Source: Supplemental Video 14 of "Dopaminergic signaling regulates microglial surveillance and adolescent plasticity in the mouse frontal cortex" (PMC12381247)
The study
The authors use two-photon imaging through a chronic cranial window in awake, head-fixed mice to ask whether frontal cortical microglia respond to dopamine signalling, in adolescents and adults. They stimulate dopamine axons with light and alter receptors with drugs.

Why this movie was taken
It is the adult (about P95) stimulation-plus-drug condition, to compare with adults unstimulated or stimulated without drug. Eticlopride (Etic, 1 mg/kg i.p.), a D2-type dopamine receptor blocker, was given about 15 min before stimulation. Cx3cr1-GFP x Th-Cre mice have GFP-labelled microglia (white here) and channelrhodopsin-tdTomato in dopamine axons (the axon channel does not appear in the frames seen). Area M2, single panel, 10 µm maximum projections. The first frame is labelled 0 min, Etic; the last, 10 min, Stim+Etic. One frame per min, taken between blue-light pulse trains (473 nm, 50 Hz, 10 pulses, one train per min). Scale bar 20 µm.

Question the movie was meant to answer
With D2 receptors blocked, do adult microglial processes and the area they cover change during dopamine axon stimulation, and if so how?

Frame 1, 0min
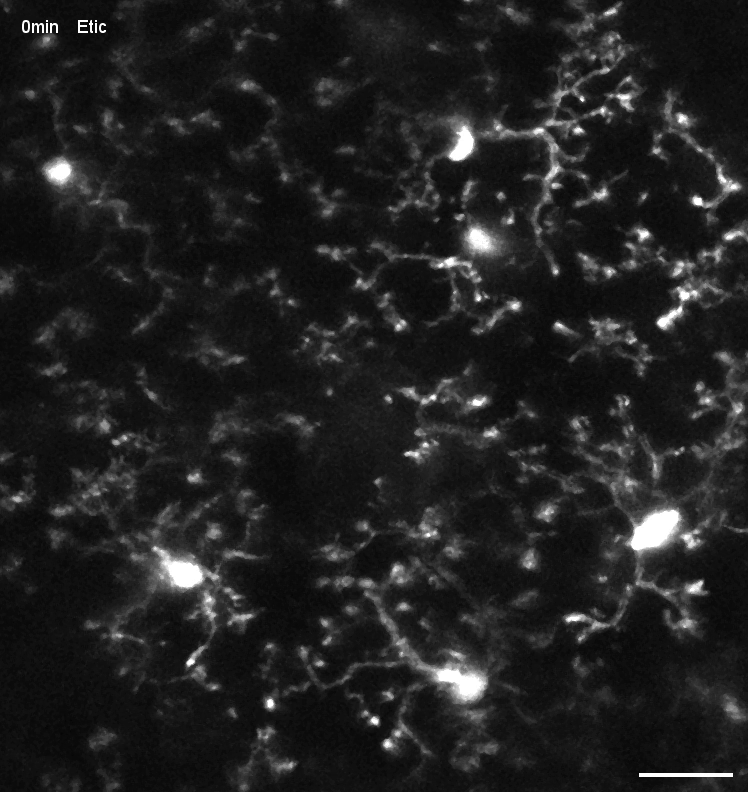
In the adult frontal cortex, microglia divide the tissue into neighbouring territories and survey it by extending and retracting fine processes over minutes, driven by actin remodelling. Here Cx3cr1-GFP fills about six cell bodies in M2. Several carry a few primary branches that split into thin twigs, many ending in bulbous tips, as expected of ramified, surveying cells. Many apparently detached fragments are probably arbors crossing the 10 µm slab from somata above or below, so gaps here need not be unsurveyed tissue.

Dopamine axons, not visible in this channel, run through the same neuropil. Light will make them release dopamine, which could act on microglia directly or through neurons and astrocytes. D1-type receptors generally raise cAMP and D2-type receptors lower it, and in other work cAMP and Gi signalling strongly shape microglial process motility. Eticlopride, already on board, should leave D1-type signalling available while blocking the D2-type arm throughout the brain, including autoreceptors that normally restrain dopamine release.

At this pre-stimulation baseline, the cells show no swollen, amoeboid shapes and no processes converging on a shared target, so there is no obvious sign of injury or activation. One frame cannot show motility, nor whether the drug itself has already altered the arbors.

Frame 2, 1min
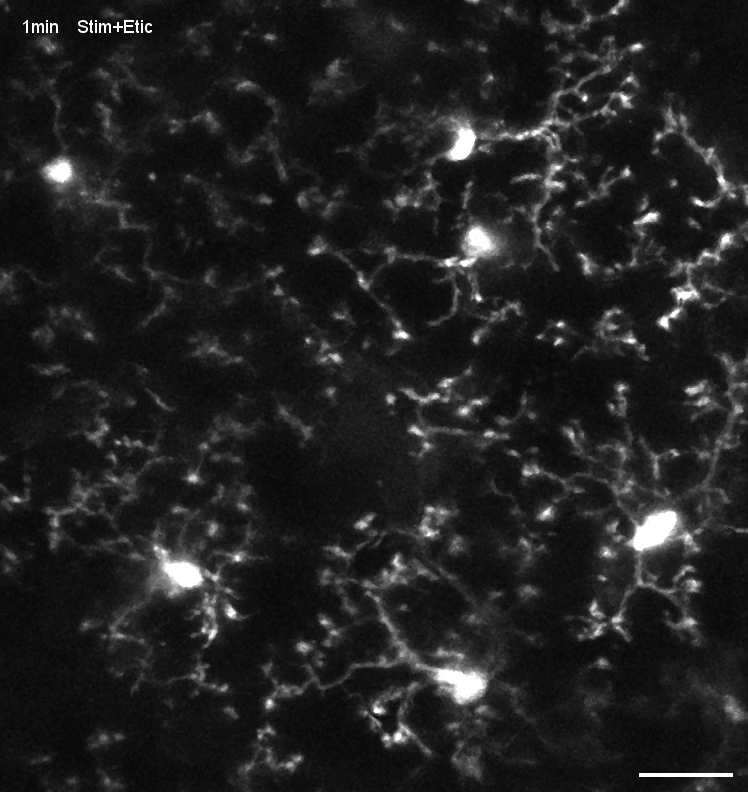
Over the first minute of stimulation the microglia rebuild much of their fine arbor while the scaffold holds. All the cell bodies and most primary branches stay put, yet about 41% of the fine-process area is not shared between the two frames. The lower-left cell makes the largest withdrawal I can see: its long descending process gives up its club-shaped end, and its tip now sits about 5 µm closer to the body. The lower branch of the right-hand cell swaps a bulb-tipped end for a spray of short twigs about 1.5 µm nearer its base. Against these losses, the upper cell's outer twig reaches about 2.5 µm further and ends in a new bulb, and the central cell's long branch becomes continuous to a bulb that was detached. Near the lowest cell, separate bulbs give way to a ring of tips around a small unlabelled space, possibly wrapping a neuropil element.

Such changes fit local actin turnover, probably at ends free of the microtubules that stabilise thicker branches. No direction is shared, so D2 blockade has not frozen the processes. With one pre-stimulation frame, this remodelling cannot be assigned to dopamine, and the baseline may have been taken more than a minute before.

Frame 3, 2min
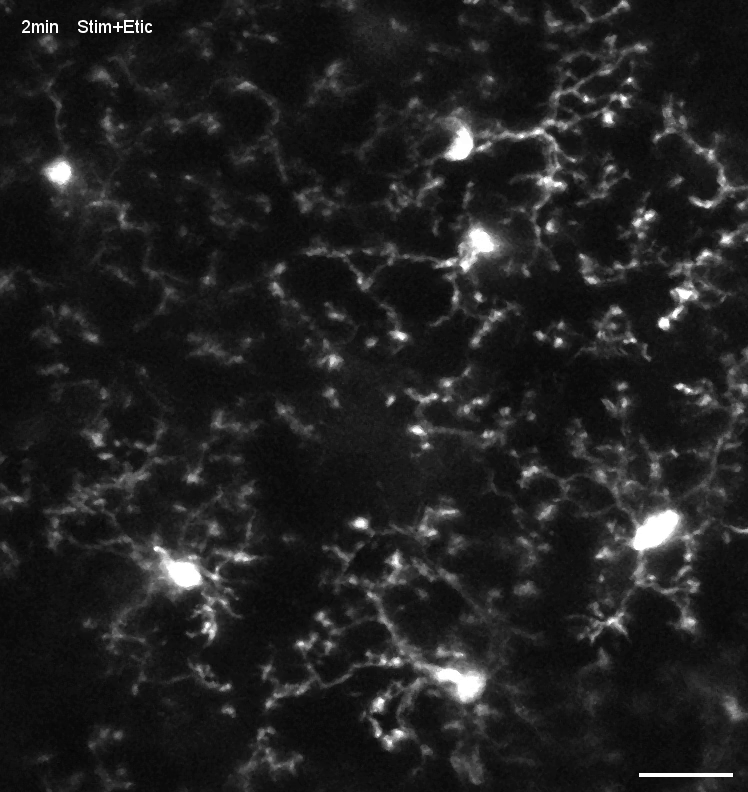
The surveying continues through the second minute of stimulation, but the microglia exchange less of their fine arbor than in the first: about 30% of it now differs from the previous frame, against about 41% then. The central cell changes its outermost ending: the bulb on its side branch flattens into a line that reaches slightly further, and the process beside it becomes more continuous. Such a trade of one end for another within a minute fits local actin assembly and disassembly, but a small focal shift could add to the apparent extension.

Below, the lowest cell's ring of tips becomes more complete, because the separate bulbs join into a chain that closes most of the way round an unlabelled space about 4 by 6 µm. Lasting into a second frame makes a brief wrapping of some neuropil element more plausible, although its partner is unseen. The straight twig beside it thins midway and keeps a rounded tip, while the right-hand cell keeps its spray of short twigs.

With D2-type receptors blocked, gains and losses stay balanced. The slower exchange could mean a first reaction passing or simply a longer gap before the first frame, and this movie cannot separate them.

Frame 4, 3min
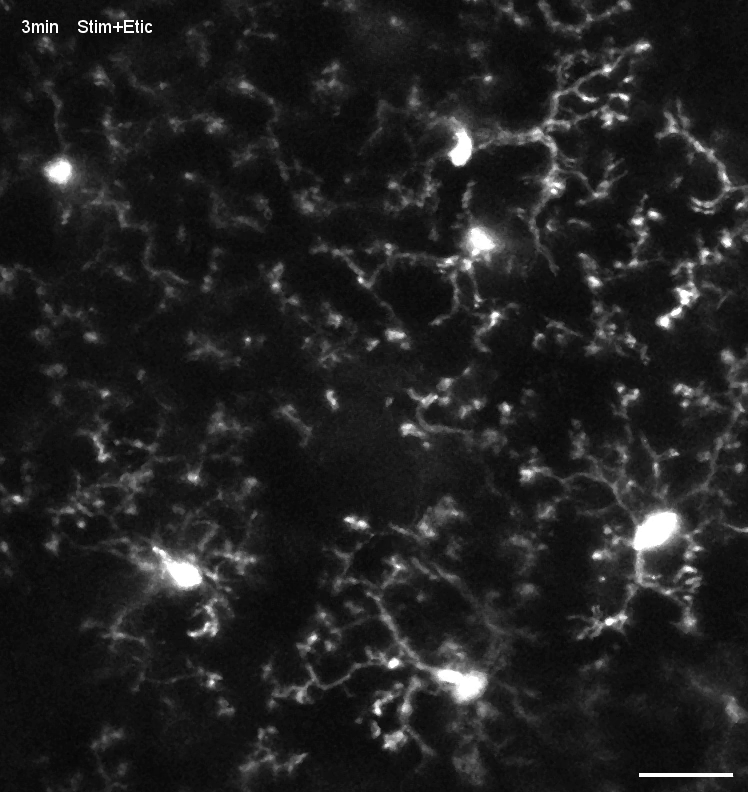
The microglia go on surveying in the third minute of stimulation, exchanging fine endings around a stable scaffold. The lowest cell's ring of tips breaks: gaps open on its outer and lower sides and leave a hooked chain of bulbs beside a thickened stalk. If it was wrapping something, the embrace lasted about two minutes. Among the detached fragments between the upper and right-hand cells, a cluster of three bulbs gives way to a thin twig and a small curl, and a neighbouring looped tangle loosens. Bulbs and thin twigs are probably alternating states of the same actin-driven tips, with a bulb marking a pause or retraction.

Two apparent gains deserve caution. The upper cell's descending branch now joins a tuft to its side, and the central cell gains a stalk to a nearby bulb. Both endings were already visible, so the links may have thickened or entered the slab rather than grown outward. Doubled process edges nearby suggest slight head motion.

The upper cell's outer twig, meanwhile, is now about 4 µm longer than before stimulation. With D2-type receptors blocked, single arms lengthen or shorten, but no collective growth or withdrawal is apparent.

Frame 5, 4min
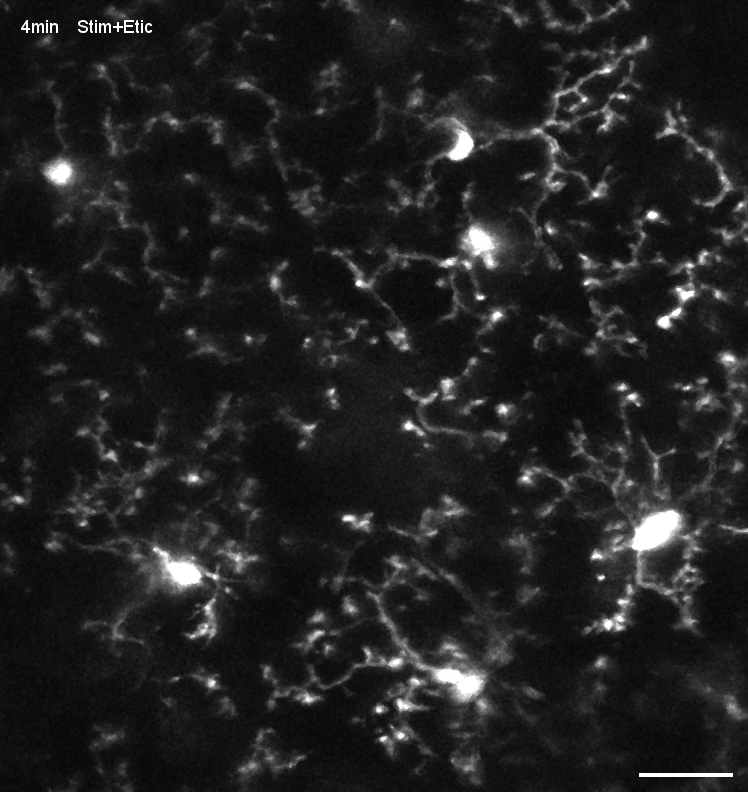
The microglia keep exchanging fine endings in the fourth minute of stimulation. The right-hand cell's spray of short twigs, present since the first minute, rounds up into a cluster of bulbs, and its reach shrinks by about 2 µm while the base of the branch holds. That supports bulbs and twigs being alternating states of the same tips, with bulbs marking retraction. The lowest cell's hooked chain breaks into scattered bulbs. The upper part of the stalk beside it persists and swells into a node that sends a short twig sideways, while its lower part dims, either because it thinned or because it left the slab.

Among the fragments to the right of the upper cell, one of a pair of neighbouring bulbs disappears, and a cross-running twig becomes a continuous bridge. The upper cell keeps its link to the side tuft, so that junction is probably real, and its descending branch gains a short side twig. Its trunk looks thinner and doubled edges have gone, more likely from less head motion than from shrinkage.

With D2-type receptors blocked, one arm is now clearly withdrawing, but remodelling across the field stays mixed.

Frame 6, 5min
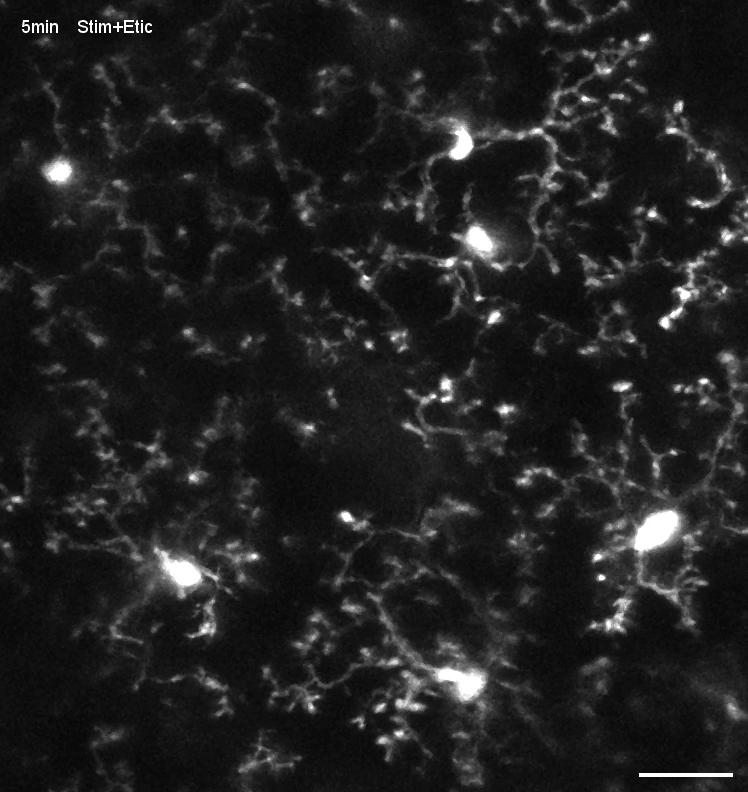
The microglia keep trading fine endings in the fifth minute of stimulation, and two neighbouring territories now meet. The upper cell's descending branch ends in a clear fork: one short arm carries a bulb, and the other curves toward a beaded process beside the central cell's body. Repulsion on contact has been proposed to space microglia in the developing retina (PMC8608893), so what these arms do next matters. Contact is unproven here, because processes at different depths can overlap in the projection.

The upper cell's link to the side tuft thins, part of its looped outer arbor breaks into separate beads, and the central cell's long branch fades toward its outer end. The right-hand cell's lower branch draws in by about another micrometre, while the upper cell's outer twig reaches about a micrometre further. Among the fragments to the right, fine curls appear beside the persistent chain of bulbs.

Halfway through, with D2-type receptors blocked, some arms withdraw steadily and others extend, so no shared directional response is apparent.

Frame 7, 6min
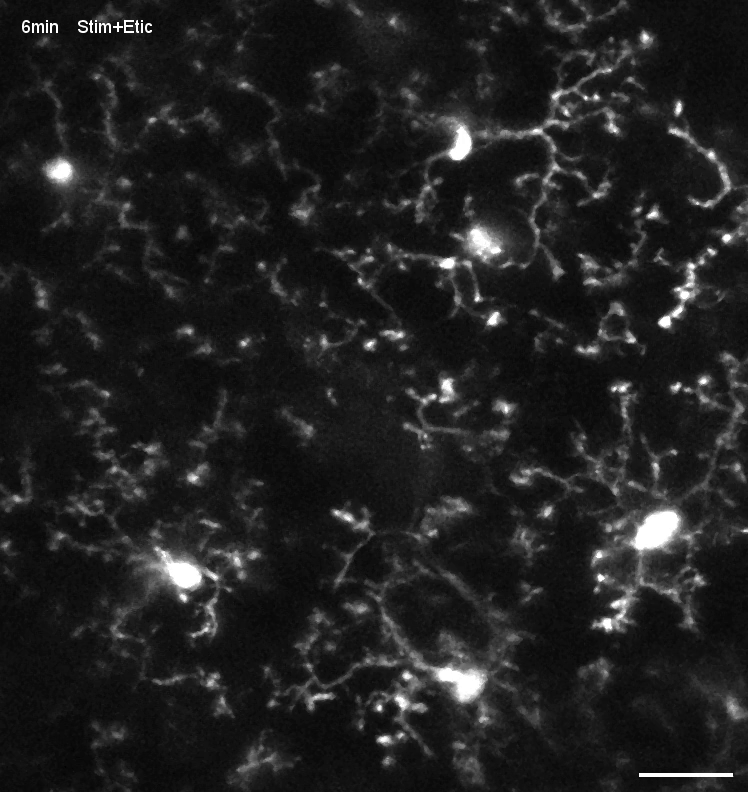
The microglia keep remodelling their endings in the sixth minute of stimulation, while their main branches hold. The lowest cell's outer process draws a compact bulb out into a rod with a short side twig, which fits a paused tip resuming actin-driven protrusion. The stalk below its body is again continuous from its node down to the straight twig, so the dimming of its lower part at 4 min was probably thinning or a move out of the slab, not lasting retraction. By contrast, a side twig of the right-hand cell shrinks to an isolated bulb.

The upper cell's curved arm stays beside the central cell instead of withdrawing, so if the two do touch, the contact has not triggered prompt repulsion. The central cell gains a link to its nearby bulb and its long branch becomes continuous again, but its blurred soma suggests a focal shift that could contribute to both.

With D2-type receptors blocked, turnover continues without an evident shared direction.

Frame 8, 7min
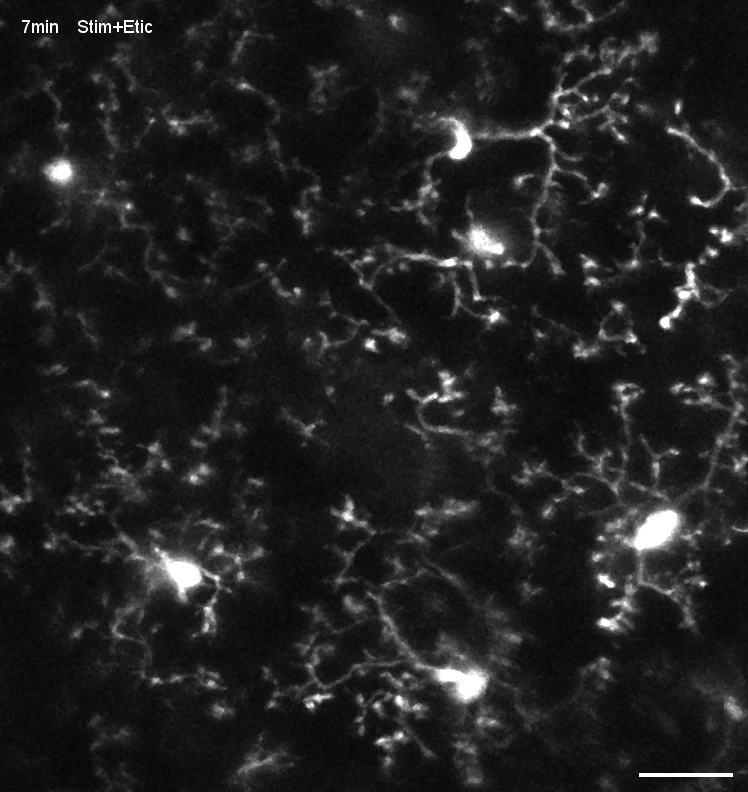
The microglia continue surveying in the seventh minute of stimulation, and several blunt endings change form. The right-hand cell's process toward the middle of the field ends in a smooth club at 6 min, but now splits into a small spray, while a twig links a formerly isolated bulb just below to the same process. This fits actin-driven protrusions sprouting from a paused tip, though the new link could partly be a thin stalk entering the slab. The lowest cell's outer rod keeps its length and gains a short point, a modest branching.

Withdrawals accompany these gains. The same right-hand cell's lower branch pulls in by about another micrometre, so its reach has fallen by roughly 5 µm since 3 min. A single cell is thus retracting one arm while sprouting on another, which points to local control of its tips. The upper cell's outermost bulb disperses into a diffuse patch. Its curved arm still lies against the central cell's process, again without prompt repulsion, and the central cell's body begins to bulge on that side.

With D2-type receptors blocked, tips change form readily, but these local changes do not add up to an evident expansion or withdrawal of whole arbors.

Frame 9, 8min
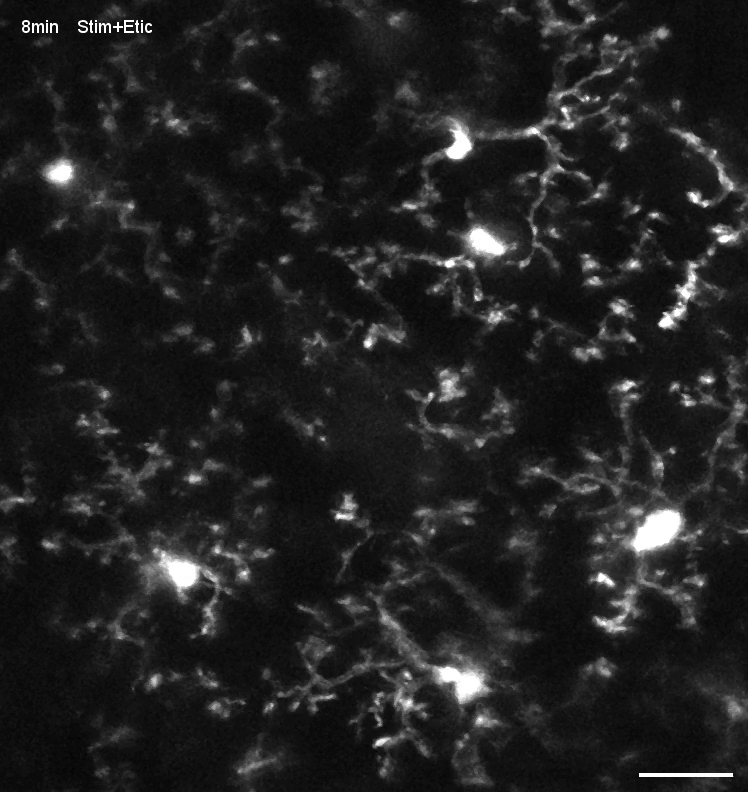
The microglia keep turning over their endings in the eighth minute of stimulation, and the possible contact between neighbouring territories loosens. The upper cell's curved arm ends in a bulb just short of the central cell, because most of the beads that bridged them at 7 min have faded. This could be a delayed withdrawal after touching. The central cell does not back away: its body sends out a short, bead-tipped stub about 3 µm long toward the same branch. Its soma is sharper, so a focal shift may contribute to both changes, though the bulge that preceded the stub was already visible at 7 min.

The upper cell's outer twig gathers a bulb again, now about 3 µm further out, its largest step since the first minute. The central cell's compact lower bulb opens into short points, as if a paused tip had resumed protrusion. Below it, a detached process curves up toward a nearby tuft.

Many branches look broader and ragged, even the stable ones, so head motion is likelier than swelling. With D2-type receptors blocked, turnover persists without an evident arbor-wide bias.

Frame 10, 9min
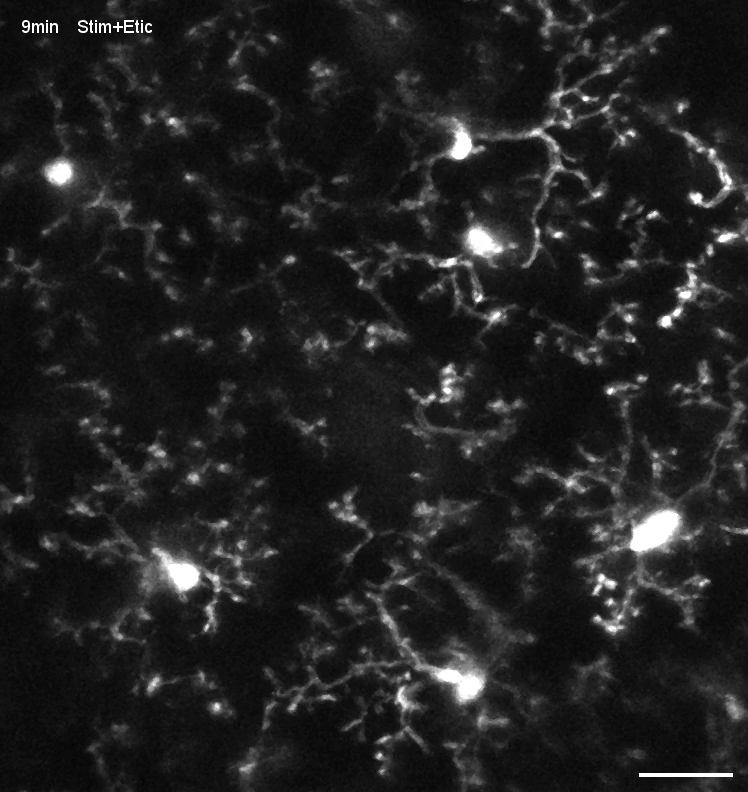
The microglia keep reshaping their endings in the ninth minute of stimulation, most clearly on the right-hand cell. The blunt end of its ascending process opens into a short crossbar with a bulb at each side, and a small loop on its process toward the middle of the field becomes a crossing with a new twig pointing down. Both fit actin-driven tips splitting to probe new directions while the supporting branches stay put. The central cell also gains a short twig below its lower side branch, while a bright rod-like ending to its left breaks into a fainter cluster.

The upper cell's curved arm still stops short of the central cell, which supports separation after the possible contact, and the other arm of its fork has largely faded.

Branches across the field are thin again, supporting head motion as the cause of the earlier broadening. Newly continuous stalks are therefore weak evidence of growth. With D2-type receptors blocked, turnover remains brisk without an evident net expansion or withdrawal.

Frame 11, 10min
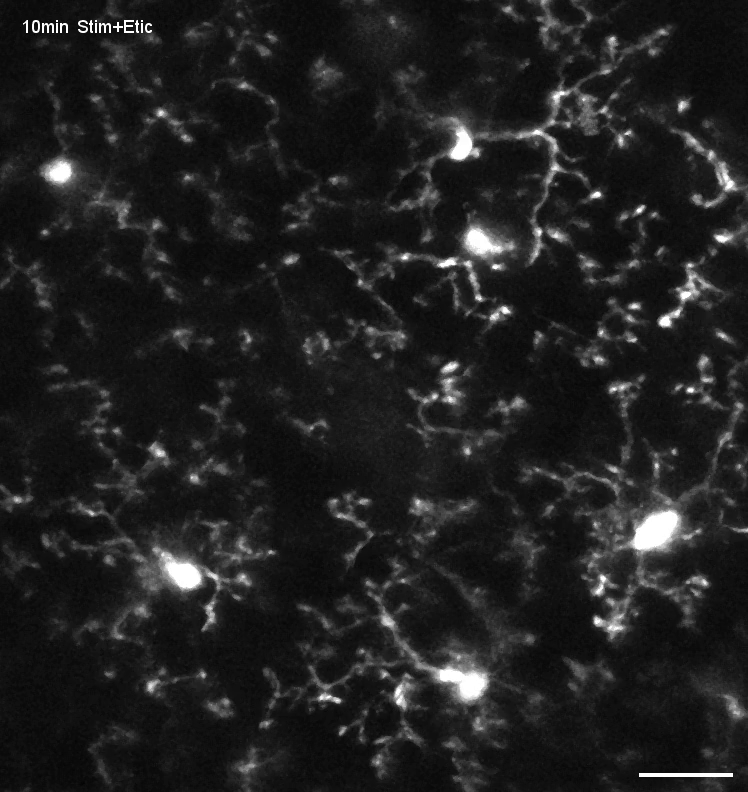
In the tenth and last minute of stimulation, the microglia keep exchanging fine endings on scaffolds that stay put. The right-hand cell's crossbar folds into a compact tuft around a tiny gap, so its new tips stay short and close to their parent branch instead of probing further out. Between two of the upper cell's outer twigs a diffuse, straight-edged patch about 4 by 8 µm appears, with no branches resolved inside it. It could be a thin sheet of membrane or motion during the scan, and one frame cannot tell. The central cell's lower side branch loses its continuous link to the bright ending beyond, and the detached curved process loses its upturned connection to the nearby tuft. Either link may have thinned or left the slab. The upper cell's arm still stops short of the central soma, whose bead-tipped stub persists.

Since baseline, the upper cell's outer twig has gained almost 9 µm, while the lower-left cell's descending process and the right-hand cell's lower branch have withdrawn by about 8 and 6 µm. With D2-type receptors blocked, adult microglia thus remained motile throughout, moving individual arms in opposite directions without obvious arbor-wide expansion or collapse. A D2 effect needs motility measured against baseline and undrugged stimulation.

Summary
Microglia divide the cortex into territories and survey it by extending and retracting actin-rich twigs from a steadier scaffold. With D2-type receptors blocked by eticlopride, M2 microglia kept doing this through ten minutes of dopamine axon stimulation. Cell bodies and most primary branches stayed put, while endings changed within a minute. Exchange was greatest between the baseline and first stimulated frames, when about 41% of the fine-process area differed, and then settled at 29–34% per minute.

A few arms moved one way for longer. The lower-left cell's descending process withdrew about 5 µm in the first minute and about 8 µm in all. The right-hand cell's lower branch turned from a bulb-tipped arm into a spray by 1 min, rounded into bulbs at 4 min and drew in by roughly 5 µm from 3 to 7 min. The upper cell's outer twig gained almost 9 µm, mostly in steps at 1 and 8 min. The lowest cell held a ring of tips around an unlabelled space at 1–2 min. The upper cell's curved arm reached the central cell at 5 min, stayed to 7 min and stopped short from 8 min. Arbors were therefore redistributed rather than collectively expanded or collapsed.

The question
Partly answered. Processes clearly change during stimulation under D2 blockade. Losses matched gains at every step, and the mean distance of fine processes from each of the five clearest cell bodies shifted by less than 1 µm over the movie, outward for some and inward for others. Covered area cannot be judged from brightness, because the intensity distribution is almost identical in every frame, as if the frames had been matched to each other.

In the adult companion movies, fine-process area changed by 34–49% per minute without stimulation and by 27–32% with stimulation alone, so this movie falls between them. That ranking also follows how much each movie jitters. The further change that builds up from one to five minutes apart, about 20%, is alike in all three. The authors' caption reports reduced surveillance in this condition, and one movie with one baseline frame, already on drug, can neither confirm nor refute it. Neither dopamine nor its axons are visible. Pooled motility, a longer baseline and motion-matched controls are needed.

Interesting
1. The upper cell's body is a crescent around an unlabelled space throughout. It may hug a capillary or neuronal soma. The shape is certain and the partner a guess; a vessel dye or neuronal label would test it.

2. The upper and central cell bodies lie only about 20 µm apart in projection. Their processes approach at 5 min and separate by 8 min, just as the central cell's body sends a bead-tipped stub toward the same branch, where it stays to 10 min. They could be recent sisters still partitioning territory, or ordinary neighbours offset in depth. Confidence is moderate for the approach and stub and low for contact or kinship. Fast z-stacks in two-colour mosaic microglia would test contact, and clonal labelling kinship.

3. Arms have opposite fates even within one cell: at 7 min the right-hand cell retracts its lower branch while another process sprouts a spray. Local cues, perhaps synapses or dopamine boutons, may outweigh a field-wide signal. Confidence is high for the shifts and low for the cause. Tracking tips in 3D against axon and dopamine-sensor channels, with and without stimulation, would test this.

